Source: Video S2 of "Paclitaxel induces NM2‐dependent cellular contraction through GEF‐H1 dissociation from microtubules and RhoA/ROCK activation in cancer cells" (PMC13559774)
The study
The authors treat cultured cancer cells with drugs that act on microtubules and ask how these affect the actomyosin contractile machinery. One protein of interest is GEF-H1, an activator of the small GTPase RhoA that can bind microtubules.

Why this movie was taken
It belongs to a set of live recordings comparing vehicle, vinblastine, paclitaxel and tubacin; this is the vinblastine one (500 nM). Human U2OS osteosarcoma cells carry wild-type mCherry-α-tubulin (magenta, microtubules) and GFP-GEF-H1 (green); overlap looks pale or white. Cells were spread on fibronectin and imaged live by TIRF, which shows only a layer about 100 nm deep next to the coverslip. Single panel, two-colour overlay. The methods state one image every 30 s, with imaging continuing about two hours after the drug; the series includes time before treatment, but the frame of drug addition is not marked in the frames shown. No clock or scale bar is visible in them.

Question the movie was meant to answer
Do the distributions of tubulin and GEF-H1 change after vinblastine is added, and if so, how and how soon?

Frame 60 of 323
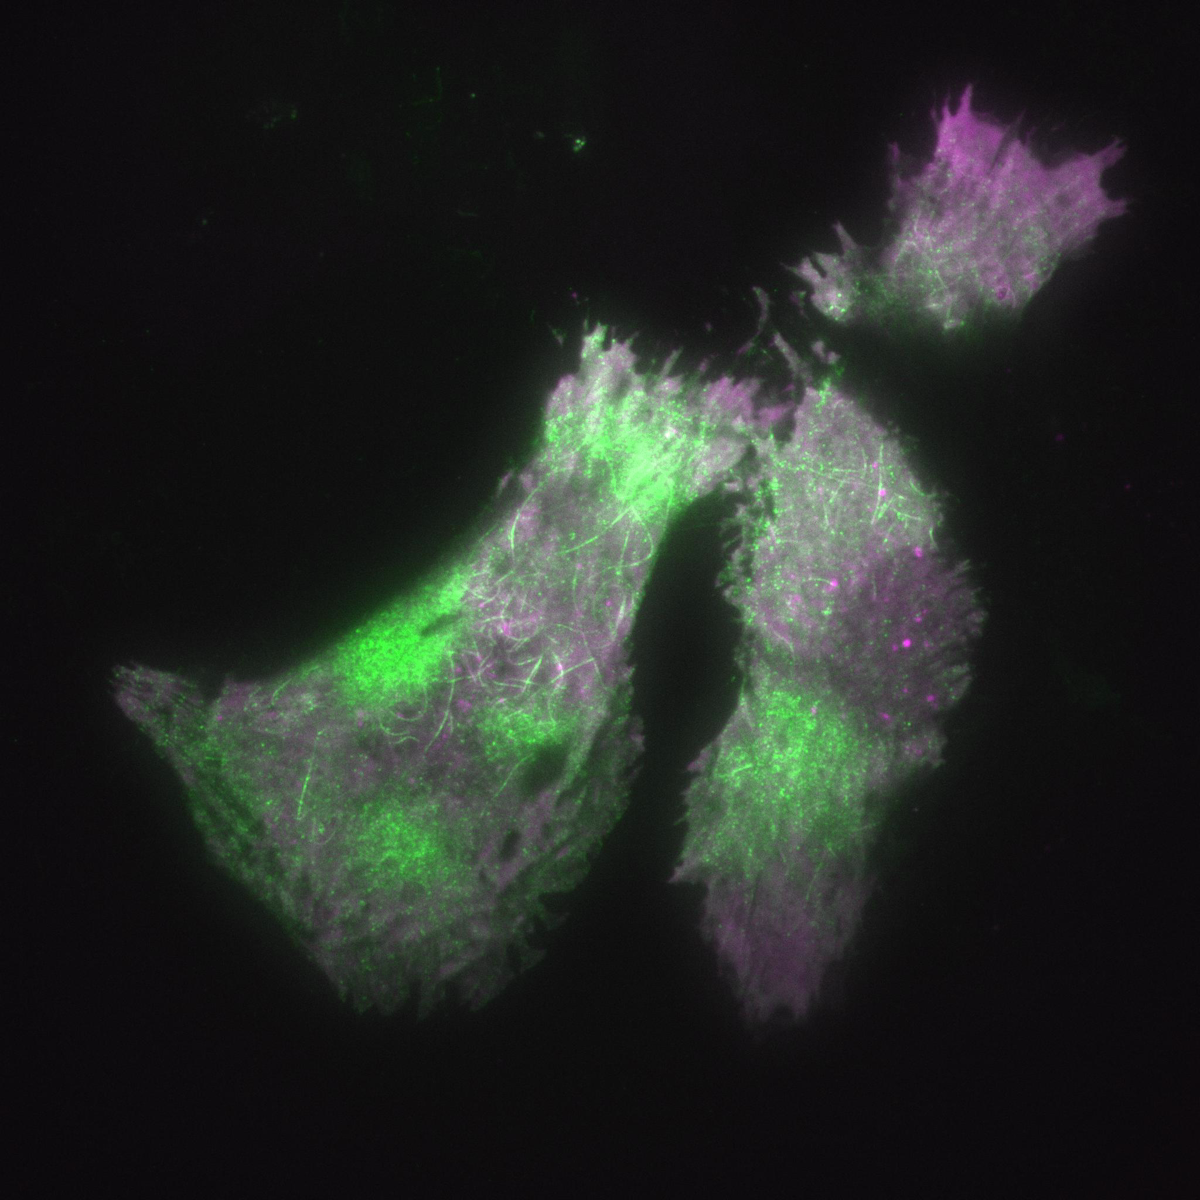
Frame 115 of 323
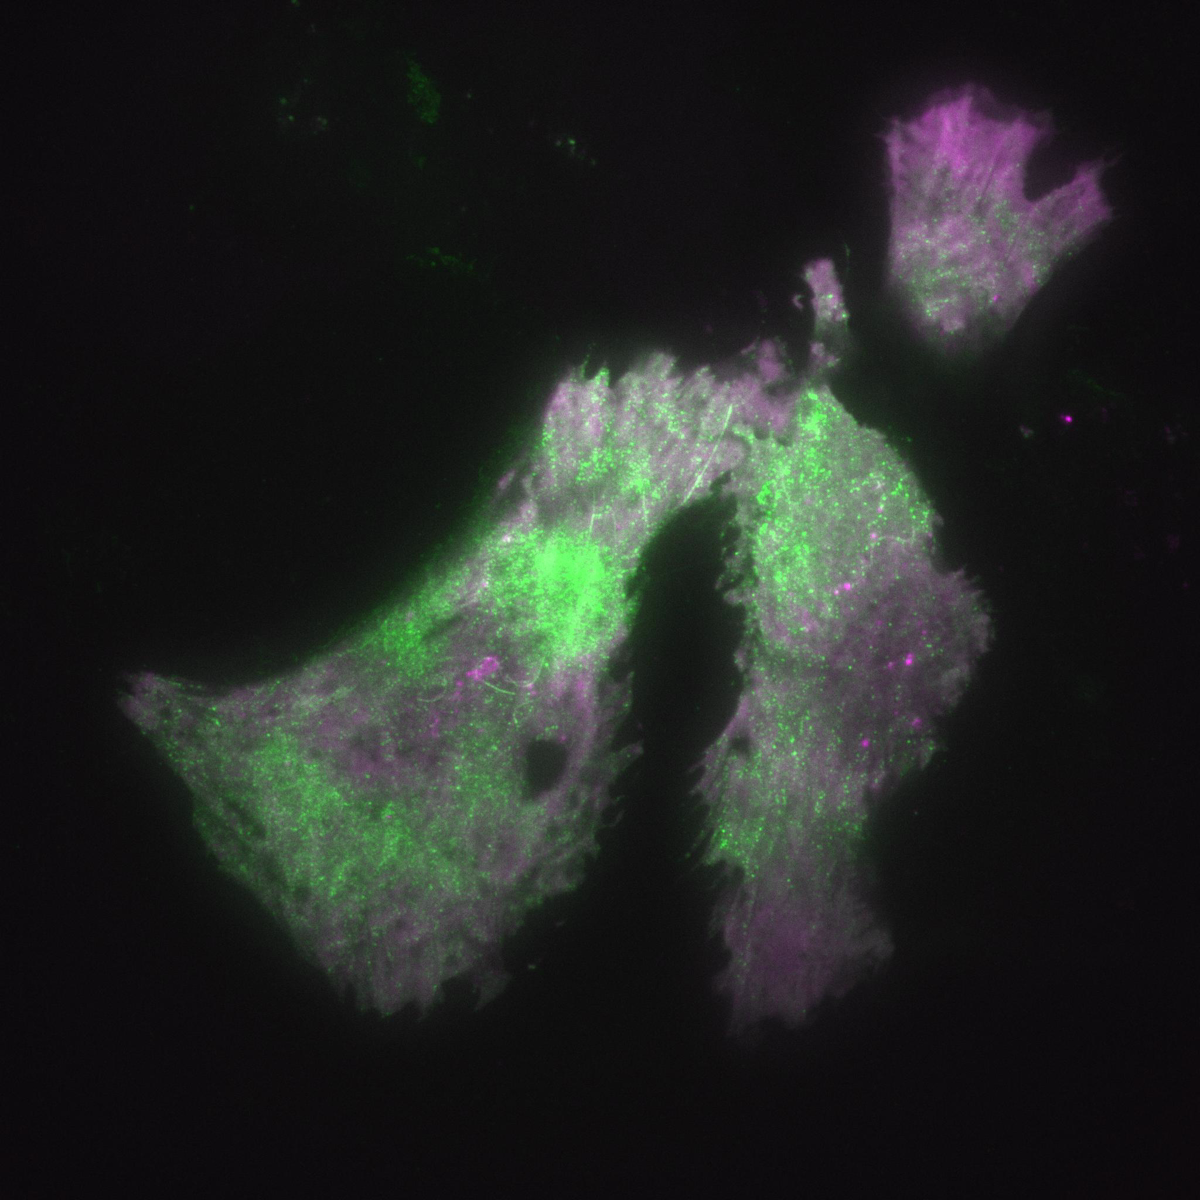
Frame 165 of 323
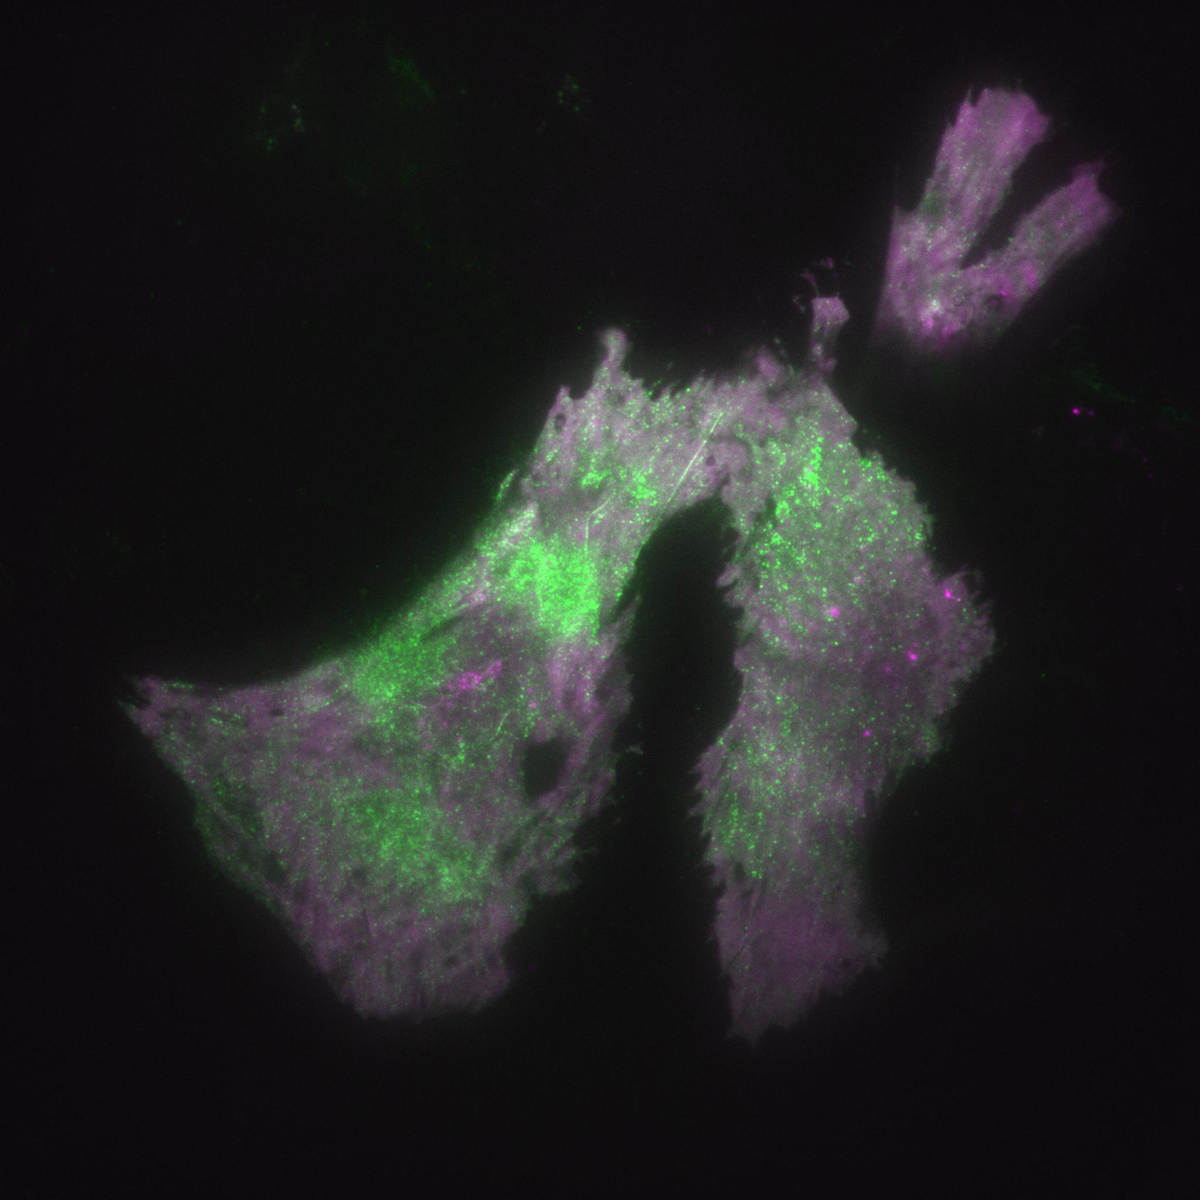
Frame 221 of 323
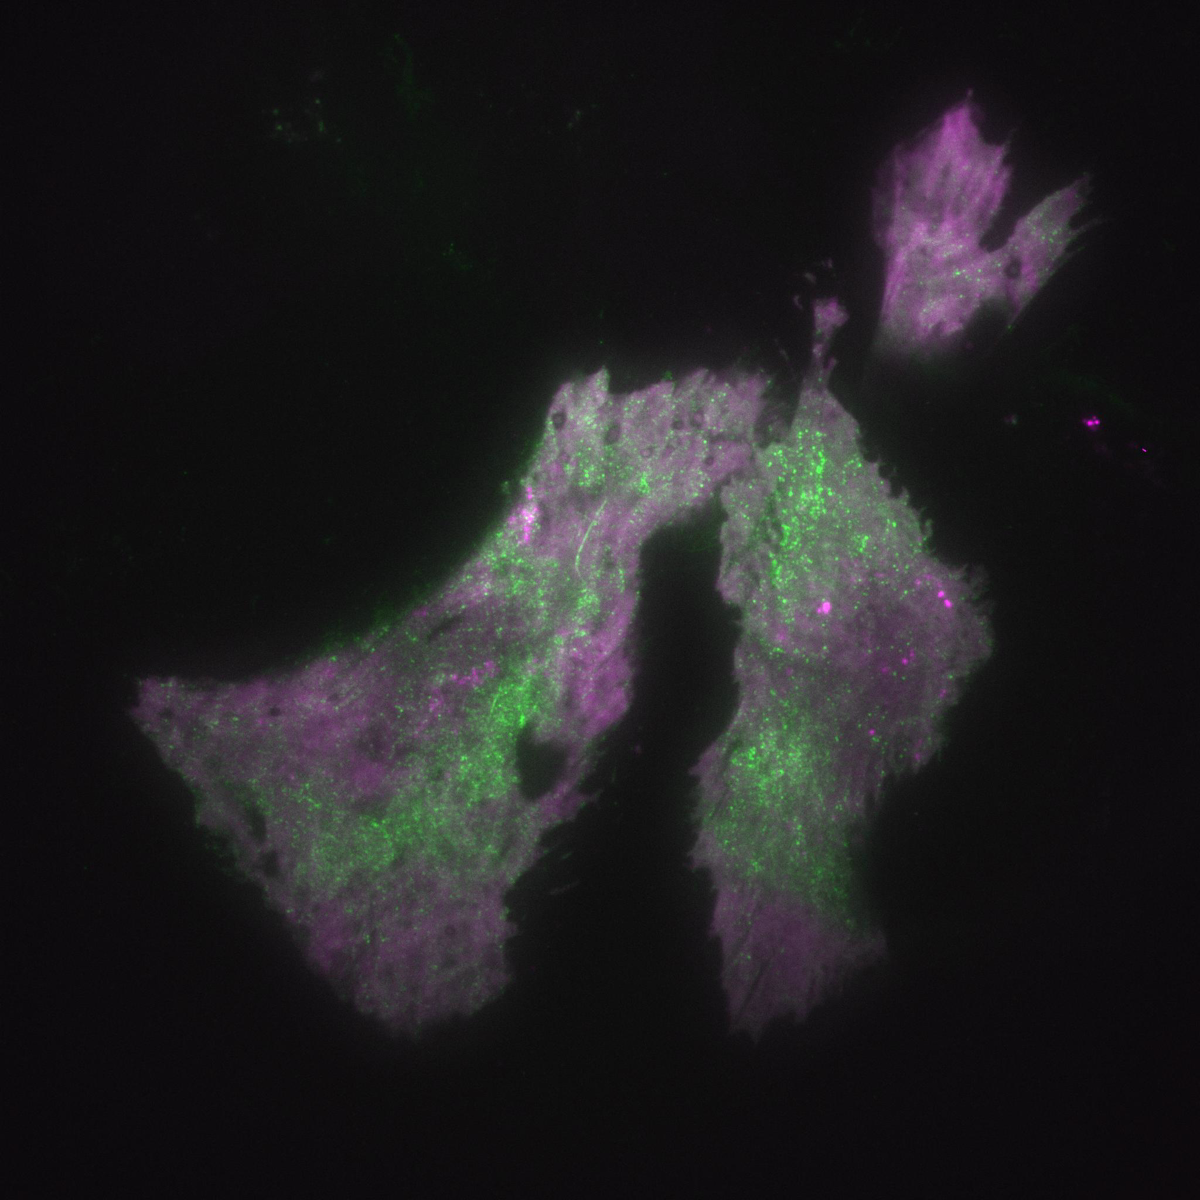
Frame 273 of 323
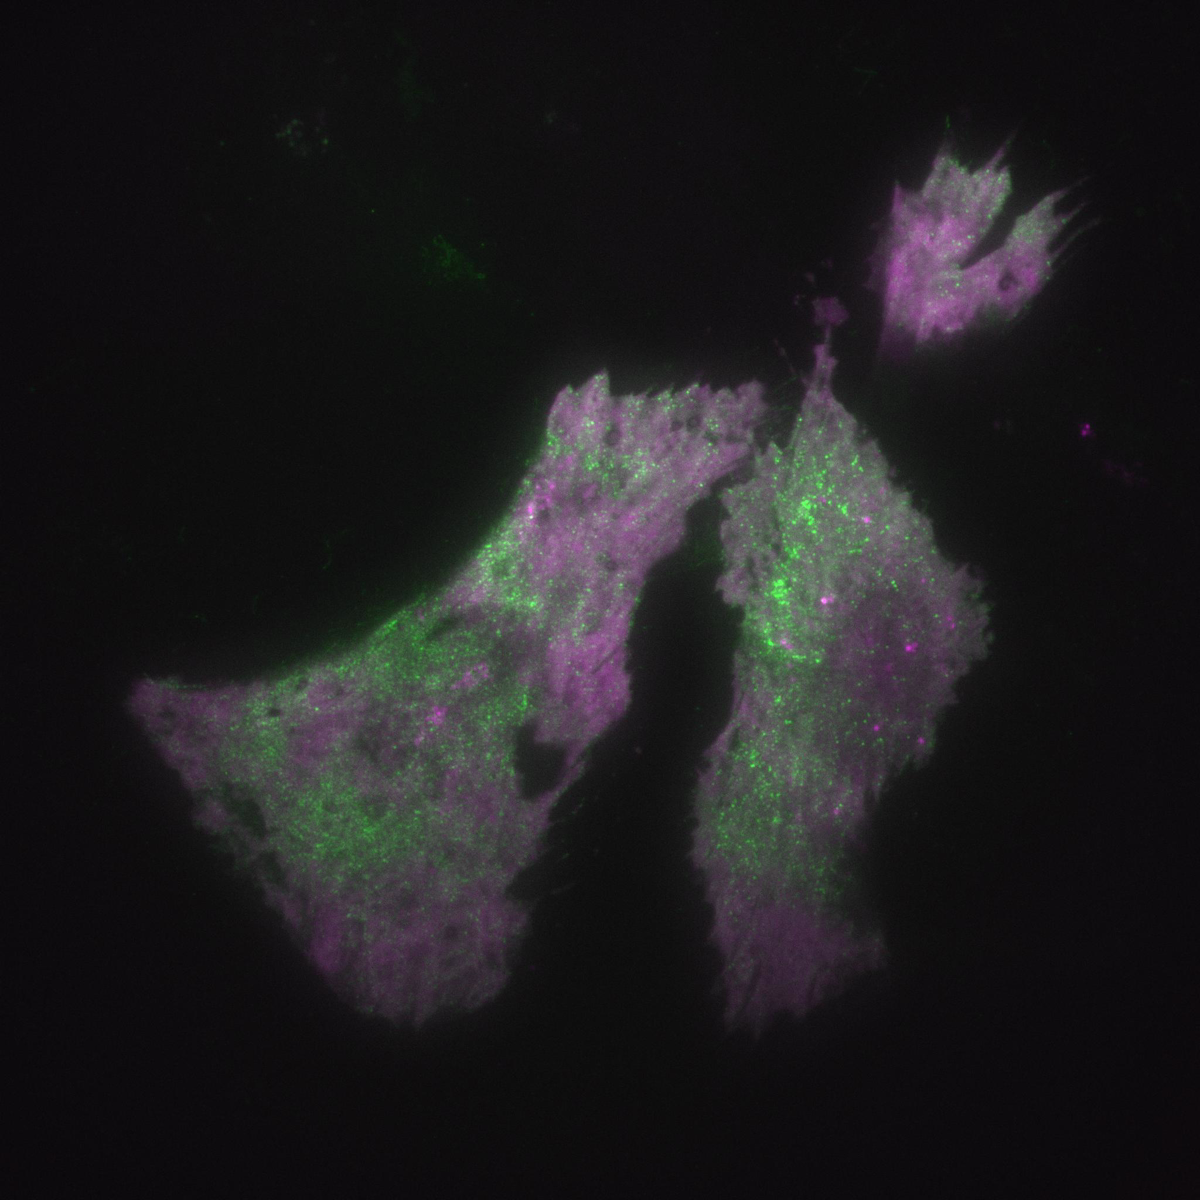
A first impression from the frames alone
GEF-H1 released by vinblastine forms recurrent cortical pulses that last more than two hours. The background asks only whether GEF-H1 redistributes. The frames show that it does not settle: broad patches appear, vanish and return in the same places, seen as repeated bright stripes in the kymograph from about frame 40 to the end. Tubulin in the same patches barely changes, so membrane movement toward the glass is an unlikely cause. Similar Rho pulses are known in nocodazole-treated U2OS cells (PMC7710677), so the mechanism is probably shared. The persistence under vinblastine, after almost all basal polymer has gone, suggests a self-sustaining cortical state that needs no residual filaments. RhoA and myosin are not labelled here.

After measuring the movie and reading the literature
Released GEF-H1 pulses for hours, changing tempo
In two of three cells filmed after vinblastine, a Rho-activating protein that normally sits on microtubules flashed on and off near the cell base for over two hours, and the rhythm differed between parts of a cell and changed over time.

GEF-H1 switches on the small GTPase RhoA and is held inactive on microtubules. The source paper asks how fast microtubule drugs free it, and answers: almost at once. This movie shows what follows. In two of three cells, freed GEF-H1 gathers near the basal membrane in broad patches that flash, fade and return until the recording ends. What drives them is untested here: RhoA, myosin and membrane are unlabelled.

The pulses are real. The GEF-H1 fast-fluctuation index is 0.027 before drug, 0.113 after and 0.081 at the end, while that of tubulin falls. Background and the third cell stay flat, although the third cell is not obviously dimmer in green. Tubulin varies 5-13 times less than GEF-H1 at left-cell sites, about 3-4 times less in the late central cell, and mostly in antiphase. That argues against membrane moving toward the glass as the main cause.

Three points amend the first reading. Onset is earlier: local peaks appear at frames 32-34, 1-2 min after the drug label, while left-cell microtubules are still visible. Early signals travel along the cell and later become mostly stationary. And tempo changes: all five left-cell sites speed up early, the arm from 12 frames between pulses to about 2.4. The central cell is mixed, and its lower region's slowing starts at the sampling limit, so it may be false.

None of three control movies (two DMSO, one tubacin) pulses. The one paclitaxel cell with wild-type tubulin does, though one of its sites already fluctuated before drug; paclitaxel with K40R tubulin is weak and partly moves with tubulin. If microtubules persist in paclitaxel, as the overlay and paper suggest, GEF-H1 release rather than polymer loss is the shared condition. Late vinblastine pulses show that dense basal polymer is not needed; a claim that no filament is needed goes beyond this view.

The likely mechanism is known. In U2OS cells, freed or mutant GEF-H1 drives Rho pulses through fast positive feedback and slow myosin inhibition, and more cytosolic GEF-H1 turns pulses into waves (PMC7710677). The source text and legends read do not mention pulses, but no figure could be opened.

So this is a new drug case of known behaviour. Tempo drift (one clear cell) and pulsing under paclitaxel (one cell) are leads. Imaging many cells every 2-5 s with a Rho sensor, volume marker and endogenous GEF-H1 would settle them.

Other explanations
1. Membrane or focus moving toward the glass: predicts both colours rise together. Tubulin is mostly in antiphase and 3-13-fold less modulated. About 4% as main cause; a small contribution, including a tubulin rise 1-2 frames after GEF-H1 (r 0.45-0.68, three left sites), is possible. In a rhythmic signal such lags are weak evidence.
2. Illumination, display rescaling or compression: predicts whole-field synchrony. Sites differ in phase and rate; background and one cell stay flat. About 1%.
3. Changed frame interval as the sole cause of tempo change: does not fit sites speeding up and slowing in the same frames. About 2%.
4. Aliasing: does not threaten the pulses or the resolved part of left-cell acceleration (12 to about 3 frames). It may fold the late left rates and the central lower region's initial 2.2 frames, so its slowing may be false. About 25-30%. My phase test could not decide.
5. Overexpressed GFP-GEF-H1 creating or enlarging the response: not excluded. DMSO cells also express it and do not pulse, so overexpression alone is insufficient.
6. Solution exchange: DMSO addition gives no pulses. About 1%.

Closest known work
Nearest opened: PMC7710677. Same: U2OS, TIRF, GEF-H1 freed by nocodazole or the C53R mutation, recurring Rho/GEF-H1/myosin pulses and propagating waves set by cytosolic GEF-H1 level. Left as new: vinblastine and paclitaxel as triggers, two-hour persistence, and site-specific tempo drift; none appeared in the passages I read, but I did not read its Table S1 or videos.
PMC13646499 (opened): U2OS TIRF pulses with GEF-H1 C53R, Rho sensor, ROCK1 and a volume marker; no microtubule drug in the passages read.
PMC11966648 (opened): theory of the same network, with oscillation and travelling fronts.
PMC13751295 (opened by keyword only; abstract): taxanes release GEF-H1 and activate RhoA. The search matched nothing, even common words, so it is not evidence of absence; this is the main gap for the paclitaxel point.
PMC5716289 (Graessl 2017; id from memory; unavailable): cited by PMC7710677 for nocodazole-stimulated Rho dynamics and for loss of pulses when GEF-H1 or myosin is disturbed. It could already contain the tempo change.
PMC11378911 (abstract only): excitable Rho in retractions.

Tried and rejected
Duplicate frames: none. Whole-field flicker: rejected. Focus or membrane approach: rejected as main cause. Saturation as source of tubulin antiphase: similar in unsaturated pixels (r -0.31 against -0.34). Wave-direction test for aliasing: undecided.
Results that cut against the reading: top-right cell flat at comparable green level; waistL and central sites do not speed up steadily; paclitaxel cell before drug already has a 99th percentile of 0.113 and one site at 0.087; another paclitaxel site rises only 0.048 to 0.071; in K40R paclitaxel one site moves with tubulin (r 0.54) and tubulin fluctuation also rises late, so I do not count that movie as a clear repeat; the first DMSO movie has a higher index before than after addition (0.044 against 0.017), so the index also registers initial drift or settling.
Invalid and unused: texture index in frames 30-40 (burned-in label), K40R 99th percentiles before drug, and one paclitaxel site outside the cell. Correction to my first draft: I called the flat neighbouring area low in GEF-H1; a check does not support that.

